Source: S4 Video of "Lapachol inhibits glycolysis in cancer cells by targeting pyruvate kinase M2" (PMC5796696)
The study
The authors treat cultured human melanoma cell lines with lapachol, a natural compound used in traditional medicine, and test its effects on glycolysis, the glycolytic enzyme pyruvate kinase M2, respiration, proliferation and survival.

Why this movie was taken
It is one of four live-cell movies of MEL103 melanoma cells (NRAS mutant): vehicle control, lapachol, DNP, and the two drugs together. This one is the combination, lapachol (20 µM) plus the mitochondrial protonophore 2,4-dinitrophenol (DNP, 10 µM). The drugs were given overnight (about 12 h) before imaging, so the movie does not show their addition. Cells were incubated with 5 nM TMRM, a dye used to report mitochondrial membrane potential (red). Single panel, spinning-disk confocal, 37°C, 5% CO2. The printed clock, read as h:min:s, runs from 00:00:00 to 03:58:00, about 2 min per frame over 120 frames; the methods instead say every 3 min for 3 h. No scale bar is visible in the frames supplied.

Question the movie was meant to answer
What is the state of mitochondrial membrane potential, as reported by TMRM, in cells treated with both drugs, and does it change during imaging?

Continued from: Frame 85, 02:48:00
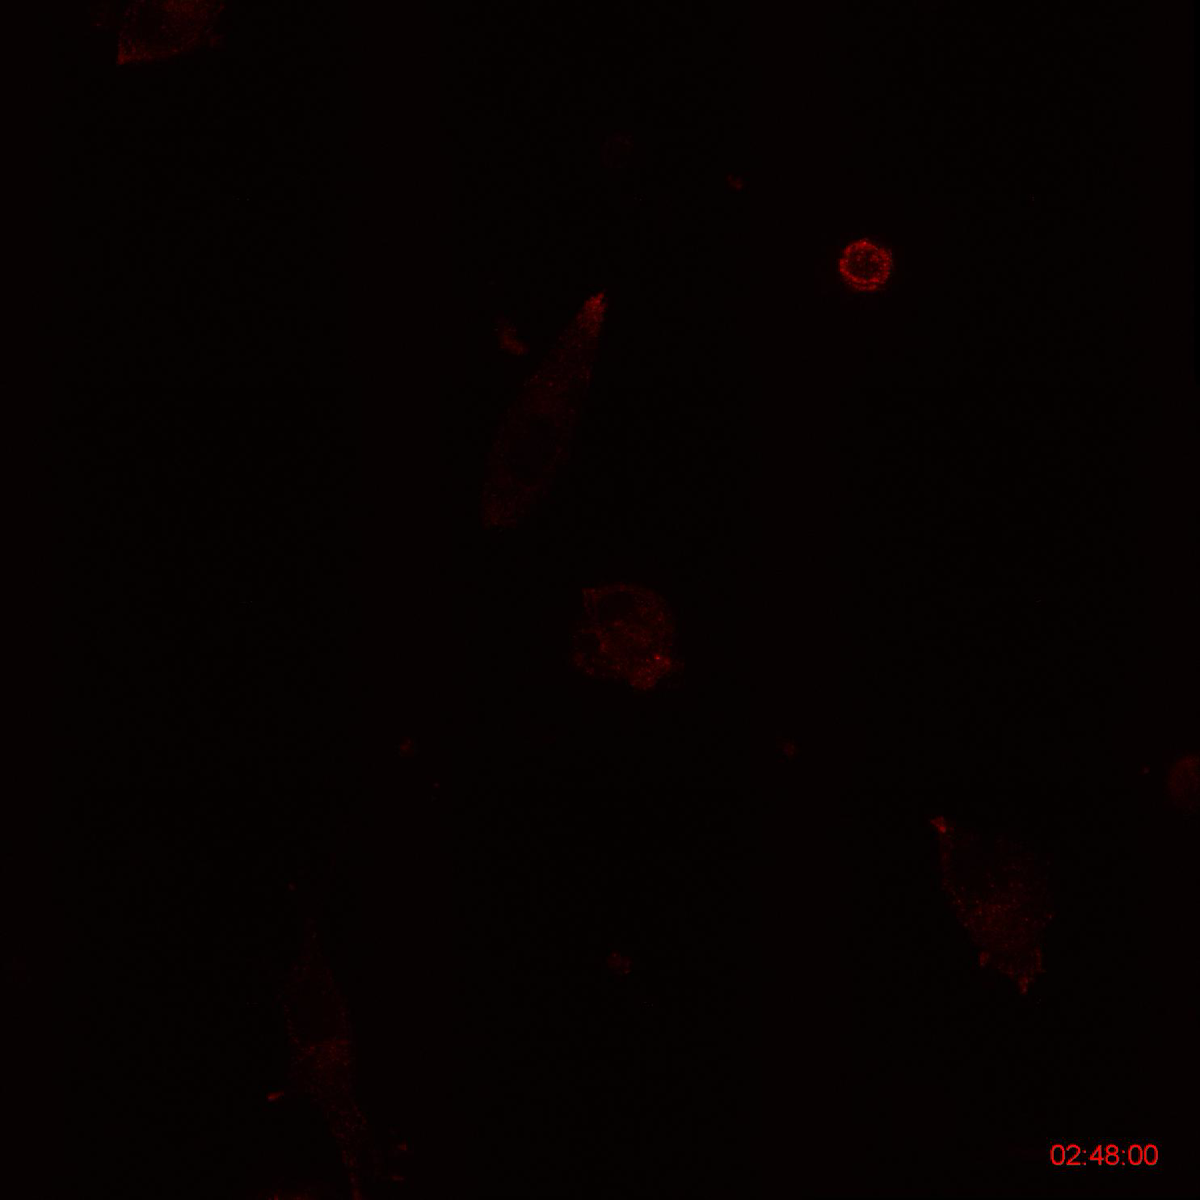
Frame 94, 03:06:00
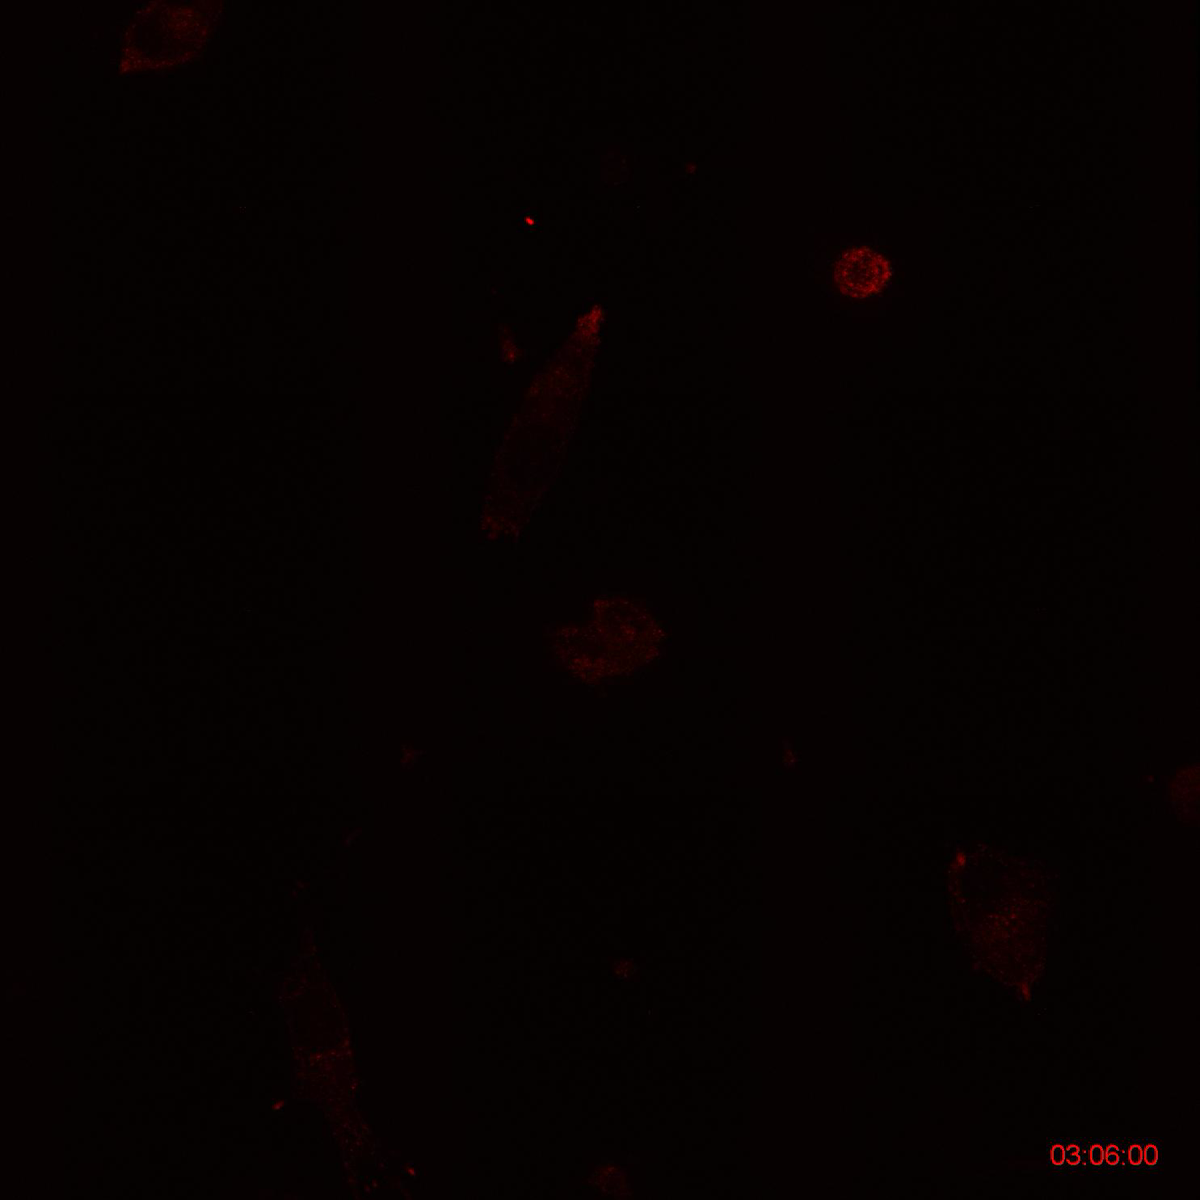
The lower central body reorients rather than simply staying contracted. Its grainy bulge is taken back into a nearly round body by 02:58, while a fainter lobe starts to show on the opposite side, and by 03:06 that lobe is broad, with a notch beside it. Adhesion and actin-driven protrusion have probably shifted to that side. The old seam does not return, but from 03:00 the notch continues into a TMRM-positive edge around the rounder part, so the lobe could be a protrusion of one cell or its smaller companion.

The lower-right cell gradually draws its upper tip toward its body and becomes broader, as slow actomyosin shortening would do. The spindle cell's rear end becomes blunt with small, TMRM-positive points, possibly retraction fibres.

The isolated round cell's ring fills with mitochondrial grains and stays compact; its satellite drifts on. The bright speck near the spindle tip appears only at 03:06, so it is more likely floating debris than repolarized mitochondria. Mitochondrial TMRM remains low but present, without a sustained field-wide trend.

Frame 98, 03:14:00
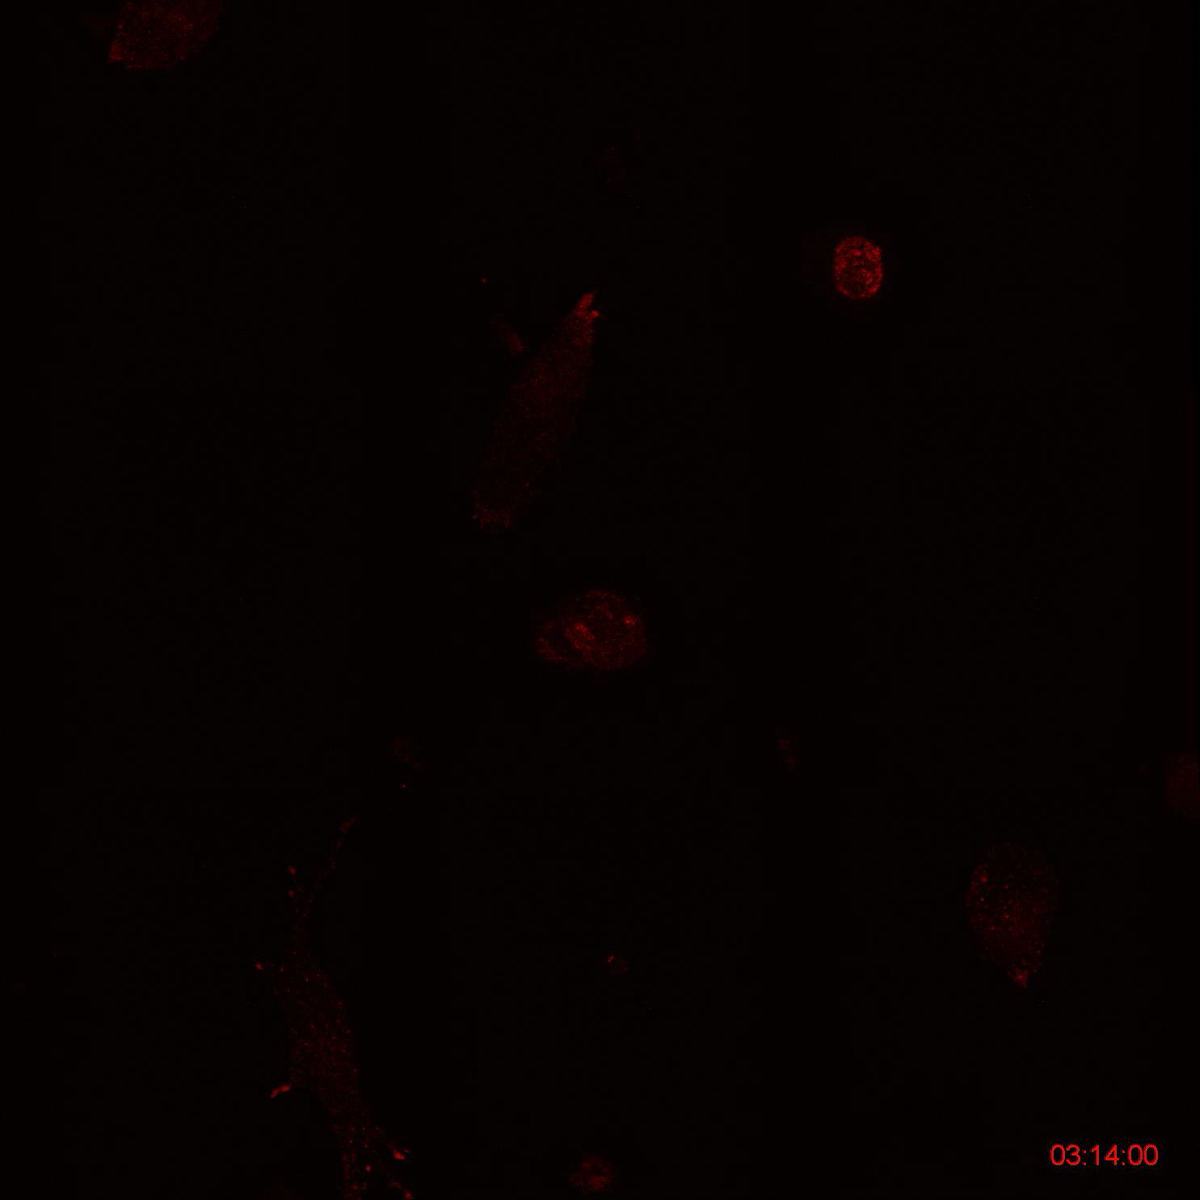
The lower central body partly draws its lobe in, but the two do not merge. The notch is still clear at 03:08, becomes shallow by 03:10, and by 03:12 to 03:14 a bright TMRM-positive patch fills the junction between the rounder part and the lobe. Mitochondria clustered at a fold, or two cells overlapping there, would fit; one cell evenly respreading would not predict a bright junction.

The lower-left cell's long upper process and fingers reappear at 03:14, and the spindle cell's tip resolves into two points. These adherent structures returning together within two minutes fit a lower optical section better than repolarization, so the central patch may partly be focal too.

The lower-right cell has lost its upper TMRM-rich tip, fading from 03:08 and still absent when its neighbour's processes sharpen. That supports true retraction of that corner, with the opposite tip still anchored.

The isolated round cell lengthens slightly into an oval but stays packed with mitochondrial grains. The bright speck is gone by 03:08, supporting debris. Mitochondrial TMRM remains low, with no sustained field-wide trend.

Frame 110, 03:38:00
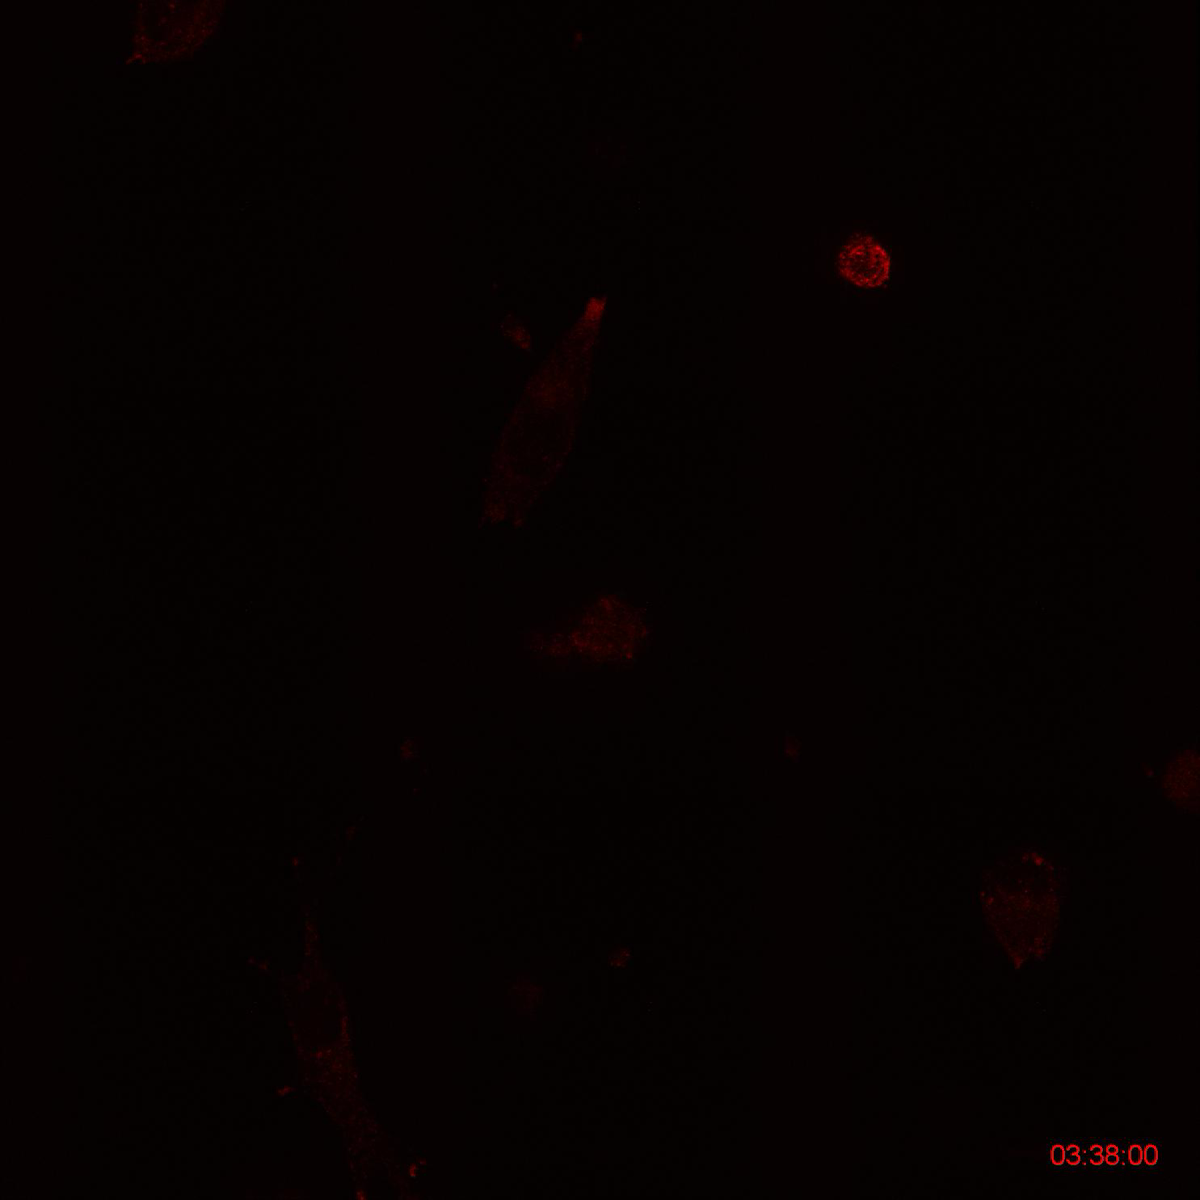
The lower central body gathers most of its mitochondria into a compact part and keeps a fainter lobe on the other side. The bright patch at their junction persists until about 03:28 and is gone by 03:32, so it was more than a momentary focal effect. The lobe fades to haze at about 03:20, then regains TMRM-positive grains by 03:36 to 03:38. That fits a lobe that rises out of the section and returns, or a thin lamella into which mitochondria move. A few bright grains sit just outside the opposite flank from 03:18, perhaps on retraction fibres or shed.

The isolated round cell stays an upright oval until 03:30, with dye-poor pockets opening within it. By 03:34 it lies crosswise, and by 03:38 it is a ring around a darker centre. Rolling or cortical reshaping fits, and its mitochondria clearly retain TMRM.

The lower-right cell's remaining lower tip blunts and the cell becomes oval. TMRM-positive grains line its upper edge, but the lost corner does not re-extend, so its retraction was lasting. The spindle cell's nuclear region clears as the lower-left processes fade, again suggesting a higher section. Overall TMRM stays low, without a sustained field-wide trend.

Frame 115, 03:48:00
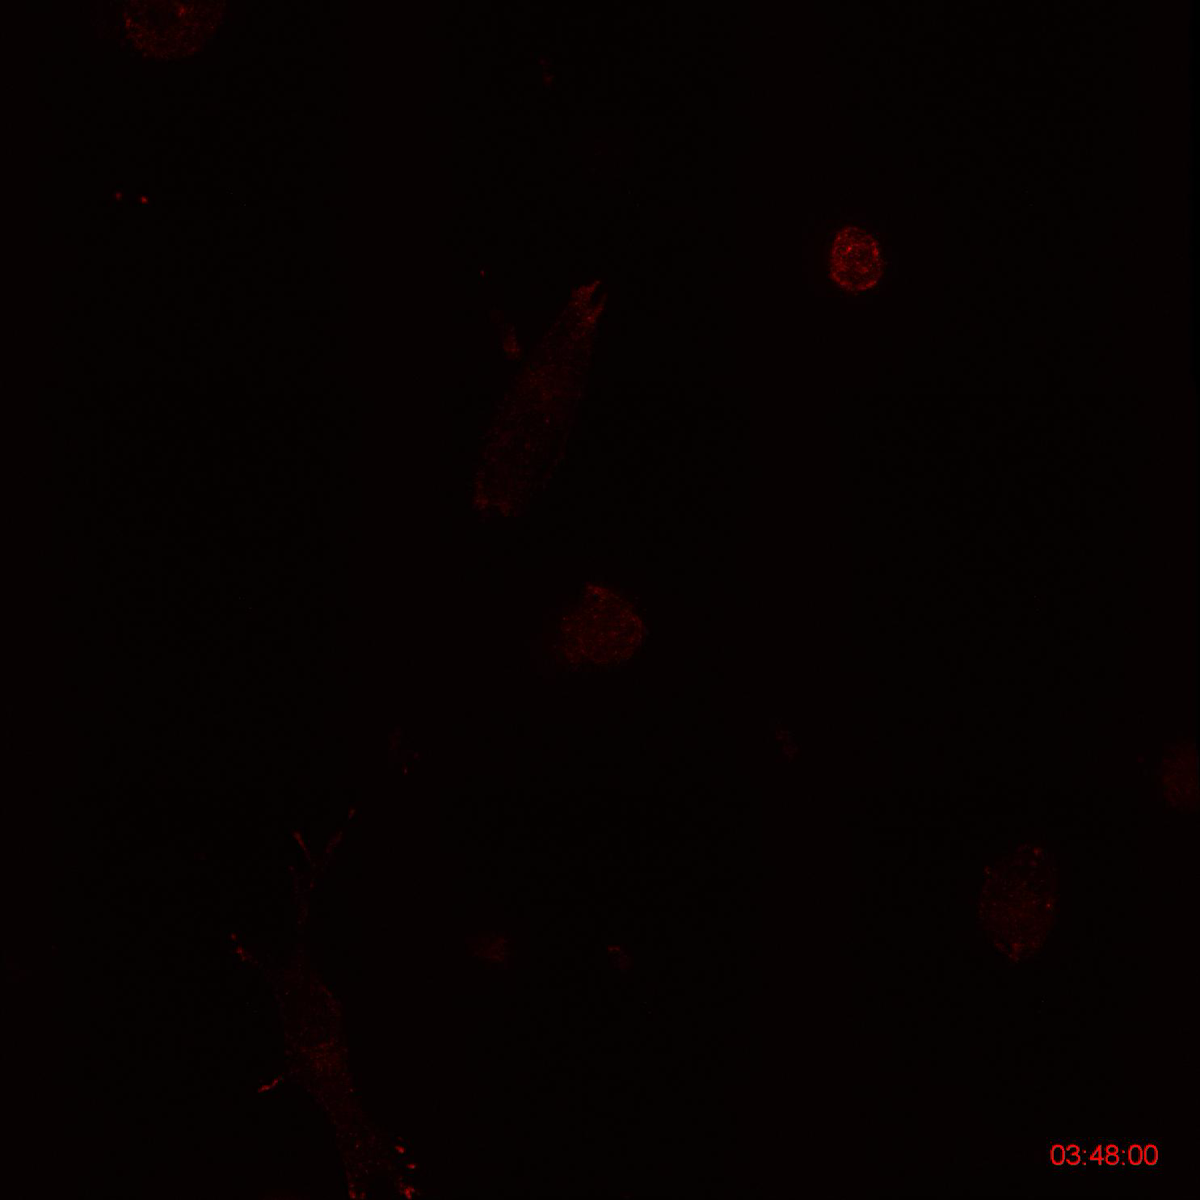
The lower central cell takes its TMRM-poor lobe back into the body. The lobe is still a tapered skirt at 03:42, shortens through 03:46 and is nearly gone by 03:48, leaving a compact, blunt-topped cell with mitochondria scattered fairly evenly through it. Over the same minutes the lower-left cell's forked upper process and fingers sharpen, implying a lower section, which should have made a thin adherent lamella clearer. That favours retraction, probably by actomyosin after adhesion was lost, though a lobe raised off the substrate would also drop out.

The lower section probably explains why the spindle cell's nuclear region fills in and its tip splits into two points. The lower-right cell stays a compact oval with scattered grains, only slightly dimmer. The left clump narrows against the spindle cell's flank, with a grain beyond it, perhaps on a residual fibre.

The isolated round cell becomes an upright oval again, still lined with TMRM-positive mitochondria. Overall TMRM stays low, without sustained recovery or collapse.

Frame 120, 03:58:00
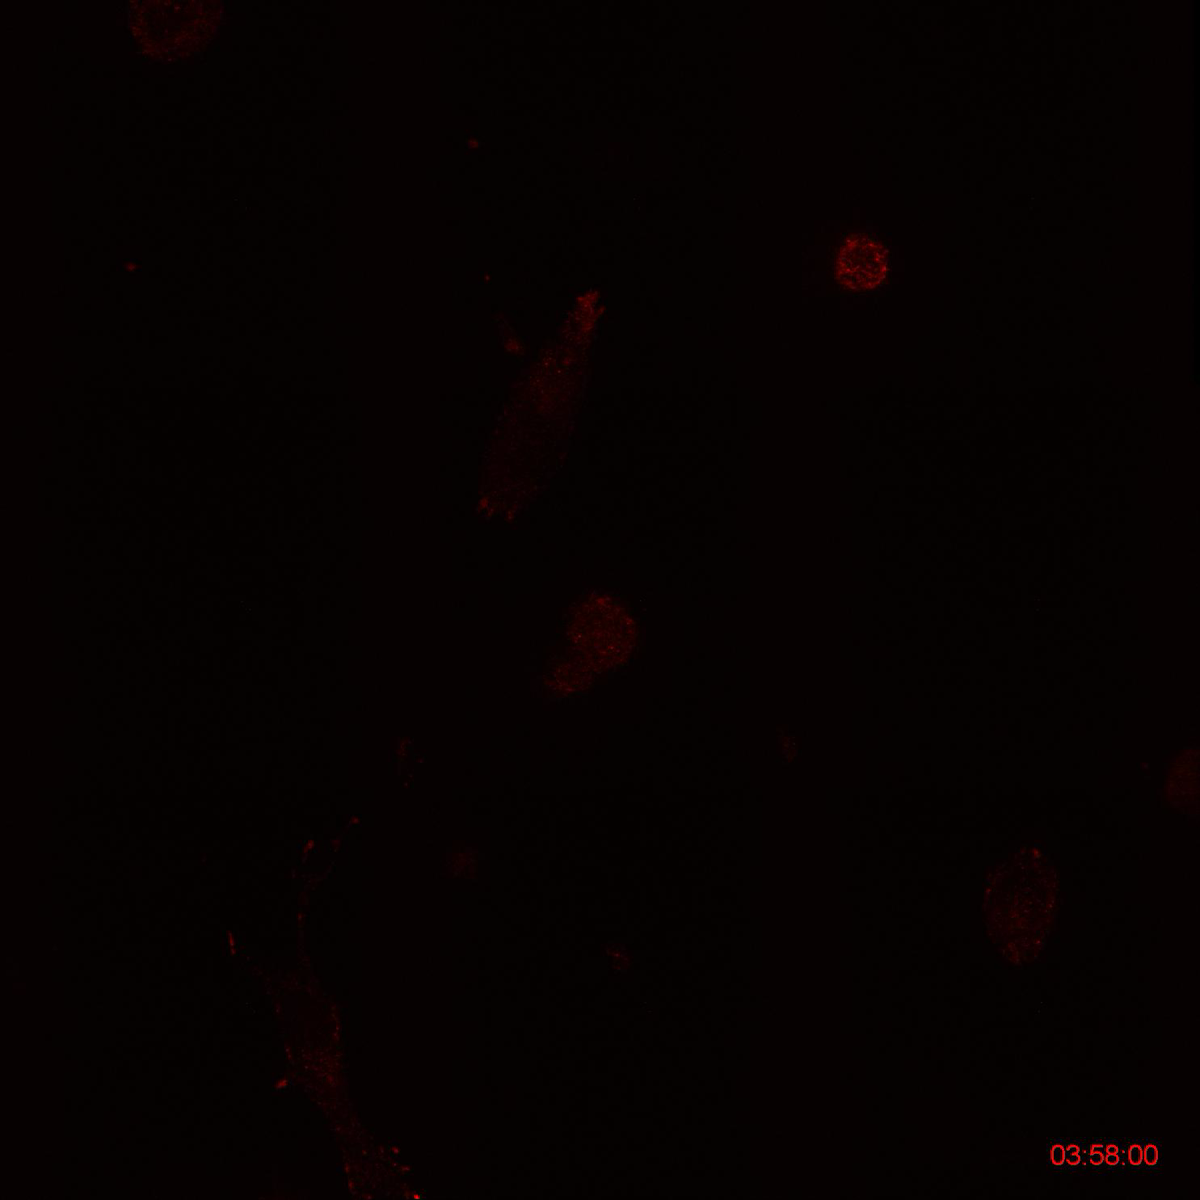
The lower central cell puts out a lobe again on the side where it seemed to withdraw one. A faint skirt is still detectable at 03:50, grows clearer from 03:54, and by 03:58 is a rounded, TMRM-positive lobe joined to the body by a slight waist. Its return weakens the full retraction I proposed at 03:48: the lobe was probably raised out of the section or poor in mitochondria, and mitochondria may now be moving in. A bleb, or the small companion cell still pressed against this one, could look similar.

The lower-left cell shortens a side process to a stub and its upper fork reduces to grains, probably by retraction, while other tips persist. The isolated round cell shortens from an oval into a disc, its mitochondria still clearly labelled.

Across nearly four hours, the field-average TMRM in the cells stays weak, but individual cells differ: the spindle cell's perinuclear signal never regained the half or more it lost before 00:34, while the isolated round cell and the cell at the top edge end brighter than they began. In the companion movies, vehicle, lapachol-only and DNP-only cells all keep stronger TMRM throughout. That fits a low potential already established under both drugs, sufficient for continued shape change, but unverified display settings and one field per condition prevent a measured difference.

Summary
MEL103 cells obtain ATP from glycolysis and from mitochondria, where respiration builds the proton gradient that drives ATP synthase. DNP lets protons leak back, and lapachol may restrict glycolysis. After about 12 h in both drugs, mitochondria hold little TMRM from 00:00 to 03:58, without field-wide recovery or collapse. Single cells do change: the upper central (spindle) cell loses more than half its perinuclear TMRM between about 00:14 and 00:34 and does not regain it, while the isolated round cell and a cell at the top edge brighten slowly. The one-frame fade at 00:32 and the hour-long fading of the lower-left cell from about 01:26 to 02:24 reverse abruptly and are probably focal.

The cells keep changing shape, so some ATP probably remains. Early on, spread cells have long processes. The upper central cell loses its fine front extension by 00:56, the arm beside it collapses between 01:20 and 01:44, and by 03:58 it is a spindle with little process left. The lower central cell and a small round cell at its side come to share one outline by 02:14; this becomes compact by 02:48, then repeatedly shows and loses a lobe. The lower-right cell becomes a smooth oval of about half its early outline, while the lower-left keeps long processes. The isolated round cell remodels for an hour, then stays mostly compact. I saw no division or unambiguous death.

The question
Partly. Mitochondrial TMRM is weak but present at the first frame and remains so at 03:58. On the same display scale, labelled areas average about 12 to 14 counts above background here, against about 40 to 59 in vehicle, 28 to 41 in lapachol alone and 20 to 28 in DNP alone, where networks or strongly labelled mitochondria are clear. All three companion averages drift down by a quarter or more, whereas this one dips by about a seventh near 00:30 and then returns. That fits a low membrane potential established before imaging, lower with both drugs than with either. It is one field each, with few cells here, saturation in the bright movies and undocumented settings, so the order is suggestive and the size of the fall is not measured. Grains in the round cell and process tips argue against complete loss, although nonspecific binding could contribute. Focus, plasma membrane potential (which some protonophores, such as FCCP, also reduce [PMC6123471]) and mitochondrial density affect the signal too. A full-depolarization control and calibrated replicates are needed.

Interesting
1. The spindle cell's perinuclear TMRM falls to less than half between 00:14 and 00:34, while the lower-left and lower-right cells hold theirs. The drop is clear and outlasts focal changes; its cause is not, because the cell also flattens and broadens. Local depolarization, dispersal of mitochondria or thinning could explain it. Test with a potential-independent mitochondrial marker and z-stacks.

2. The isolated round cell's outline shrinks by about two-fifths by 00:56, with TMRM about two-fifths denser and its total little changed or slightly lower, so packing suffices. From 01:14 to 03:58 its outline hardly changes, yet TMRM density rises by roughly a third more. Partial recovery of potential, a thicker section through a rounder cell, or altered plasma membrane potential could explain that. Test with z-stacks, a volume dye, a mitochondrial-mass marker and a caspase reporter.

3. Several spread cells lose long processes, comparing 00:00 with 03:58, while one keeps them. Labelled area falls by about a fifth here but not in the companion movies, although some vehicle cells also withdraw thin processes. Uneven ATP supply, adhesion loss or imaging stress could explain this. I am fairly confident of the retraction, not its cause. Test with an ATP biosensor and an adhesion marker. TMRM also concentrates at some process tips, notably the spindle's front end at 01:14 and 02:48; whether mitochondria there supply local ATP or are trapped by retraction is open.

